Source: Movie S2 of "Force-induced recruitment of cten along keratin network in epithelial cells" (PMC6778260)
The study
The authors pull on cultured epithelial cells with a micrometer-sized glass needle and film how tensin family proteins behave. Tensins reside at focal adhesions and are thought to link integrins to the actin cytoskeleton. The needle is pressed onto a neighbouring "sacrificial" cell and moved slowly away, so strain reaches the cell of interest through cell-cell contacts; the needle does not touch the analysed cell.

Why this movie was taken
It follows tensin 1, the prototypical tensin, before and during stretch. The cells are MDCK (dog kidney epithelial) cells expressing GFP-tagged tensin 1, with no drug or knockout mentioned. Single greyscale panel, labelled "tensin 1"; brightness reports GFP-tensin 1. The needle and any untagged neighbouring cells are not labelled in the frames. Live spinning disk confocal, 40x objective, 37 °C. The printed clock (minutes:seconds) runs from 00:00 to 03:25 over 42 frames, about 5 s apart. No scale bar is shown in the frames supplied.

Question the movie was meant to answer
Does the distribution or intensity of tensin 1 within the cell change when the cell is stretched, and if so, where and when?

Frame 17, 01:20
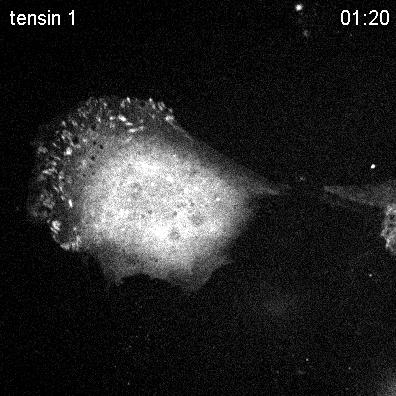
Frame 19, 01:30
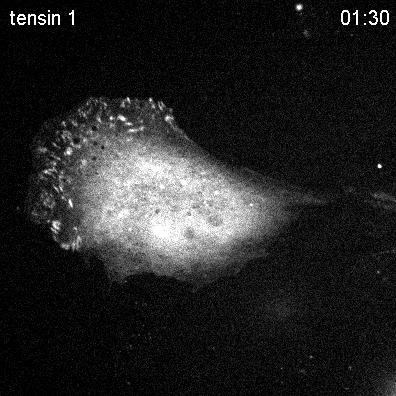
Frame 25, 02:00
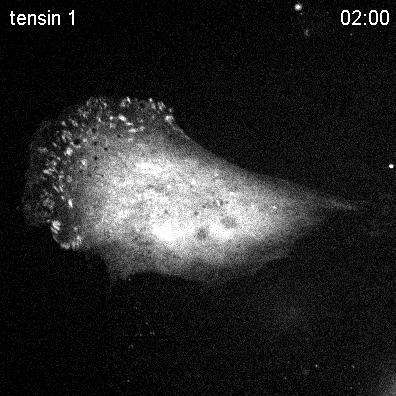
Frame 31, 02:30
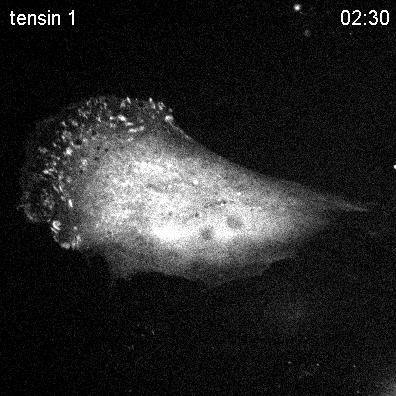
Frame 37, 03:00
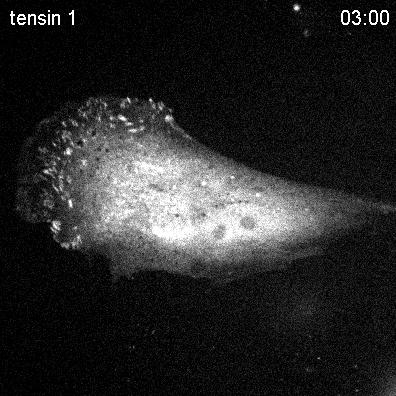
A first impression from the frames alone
A bright oval domain containing the two large inclusions emerges, turns and moves as a unit while the surrounding cytoplasm stretches. The two inclusions keep nearly the same spacing while the line joining them turns toward the pull and the small bright spots nearby separate. In the last 30 s or so the signal around them forms a rounded bright oval, distinct from a bright patch left behind nearer the lamella. A nucleus with two nucleoli fits the stiffness and the rotation. The tagged protein would then be abundant in or over the nucleus, which is unexpected for a large adhesion protein. Either tensin 1 (or a cleaved GFP fragment) is nuclear, or the stiff nucleus keeps the cell thick locally while the cytoplasm thins around it. Strain-driven nuclear entry is possible but not shown. A dimmer mottled patch nearer the lamella early on is a rival candidate for the nucleus; the inclusions would then be vacuoles in a stiff region.

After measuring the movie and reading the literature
A probable nucleus glows with tagged tensin 1
In the one dog kidney cell filmed with tagged tensin 1, the probable nucleus, marked by two dark spots like nucleoli, travels and turns with the pull while staying at least as bright as the cell around it, whereas cells with the related protein cten have dark nuclei; it was not tested whether the region is the nucleus or whether the glow is intact tensin 1.

The tests that would settle this claim cannot be run: the only tensin 1 cell on film has no DNA dye, transmitted-light image, z-stack, volume marker or blot. What follows rests on one cell.

When that cell is pulled to the right, two round dark inclusions travel together, trackable in all 42 frames. Their spacing stays at 27-30 px while the cell more than doubles in length and halves in width. The line between them swings from 59 to about 15 degrees from the pull axis, more than half of it before the first reader's interval. Two puncta behind the pair lag it, moving about 35 px against 63, though they do not separate from each other. In the last half minute a bright oval surrounds the pair. The paper's Fig. 1B prints it without comment.

The best reading is a nucleus with two nucleoli. Cten nuclei in two of two movies measured also move towards the needle, lengthen modestly and turn to the pull axis. The rival, a dim patch nearer the lamella, has weak contrast and shrinks to a slit. Against my reading, two points cannot separate rigid turning from stretch with sideways squeeze, and the oval looks longer than a cten nucleus, so it may include thick cytoplasm.

Strain-driven entry is unlikely but not excluded. The core is already brighter than its flank in frame 1 (1.19), dips to about 1.08 and ends at 1.25; net core signal rises 8%. Yet the ratio climbs over frames 20-42, the ends of the oval brighten by 10-30%, the signal summed over the cell rises by half, and 11-13% of local pixels are clipped. Steady background and adhesions argue against gain or bleaching. Thinning cytoplasm or a focus shift would explain these changes; that is inference.

What remains is static. Five of five cten nuclei measured in four movies have 0.47-0.64 of cytoplasmic signal, while this tensin 1 cell shows no region that dark and its likely nucleus is as bright as its surroundings or brighter. Native tensin 1 is 220 kD, so a nuclear glow points at least as readily to a GFP-bearing fragment. A review describes cten, in contrast to tensin 1, as a nuclear shuttler, and a collaborating lab put nuclear tensin 1 antibody staining down to the secondary antibody because the knockout shows it too. My searches found no report of nuclear GFP-tensin 1. The mechanics is ordinary: stretched MDCK nuclei strain less than cytoplasm. A DNA dye and an anti-GFP blot are the needed tests.

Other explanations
(1) Strain-driven nuclear import: about 4%. Against: bright in frame 1; ratio 1.19, 1.08, 1.25, net core rise 8%. For: ratio and parts of the oval rise over frames 20-42; a volume marker would be needed to exclude it. (2) Vacuoles in a stiff or thick region, nucleus elsewhere: about 15-20%. The dim patch at (133,190) is the candidate: contrast 191 vs 210 (frames 9-16) and 201-209 vs 213 (frames 1-3), no clear outline, shrinks to a slit by frame 42, against 0.47-0.64 for cten nuclei. (3) Nuclear signal from a cleaved or truncated GFP-bearing fragment rather than full-length tensin 1: 55-60% given a nucleus; tensin 1 is 220 kD, above the passive pore limit (established knowledge), and a calpain substrate; untested. (4) Out-of-focus cytoplasm over a dark nucleus: about 15%. For: thick cell, clipping, focus-like jumps. Against: core brighter than flank, inclusions keep contrast, and five cten nuclei stay dark. (5) Bleaching or gain artefact: not supported, background and adhesions steady.

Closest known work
Nearest for the motion, PMC12308074 (opened): in stretched MDCK cells nuclear strain is about half and cytoplasmic strain about twice cell strain. Same principle; differs by substrate stretch and no tensin. Nothing is left as new in the mechanics. Nearest for the signal, PMC6861224 (passages opened): MDCK cells of a collaborating lab; nuclear TNS1 antibody staining is in wild type and knockout alike and put down to the secondary antibody; GFP-TNS1 was expressed but its nuclear level is not mentioned in the passages read, and its figures were not seen. Left as possibly new: nuclear GFP-tensin 1 signal in one cell. PMC10305691 (passages): cten, in contrast to TNS1, can shuttle to the nucleus. PMC9687257 and PMC12383349 (passages): no nuclear tensin 1 found. PMC13558057 (passages): nucleus escapes its keratin cage under sustained stretch. PMC2632886 (keyword search): no match. PMC4895192 (abstract only): paxillin enters the nucleus.

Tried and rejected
Dense optical flow for a local strain map: failed its positive control. Threshold contours of the oval: merged with the rear patch. Automatic punctum linking: broke at fast pulls. Bleaching and gain change: not supported. Dim patch as nucleus: weak contrast, shrinks to a slit. Rigid rotation as the only account: not provable from two points. Strain-driven import: disfavoured, not excluded.

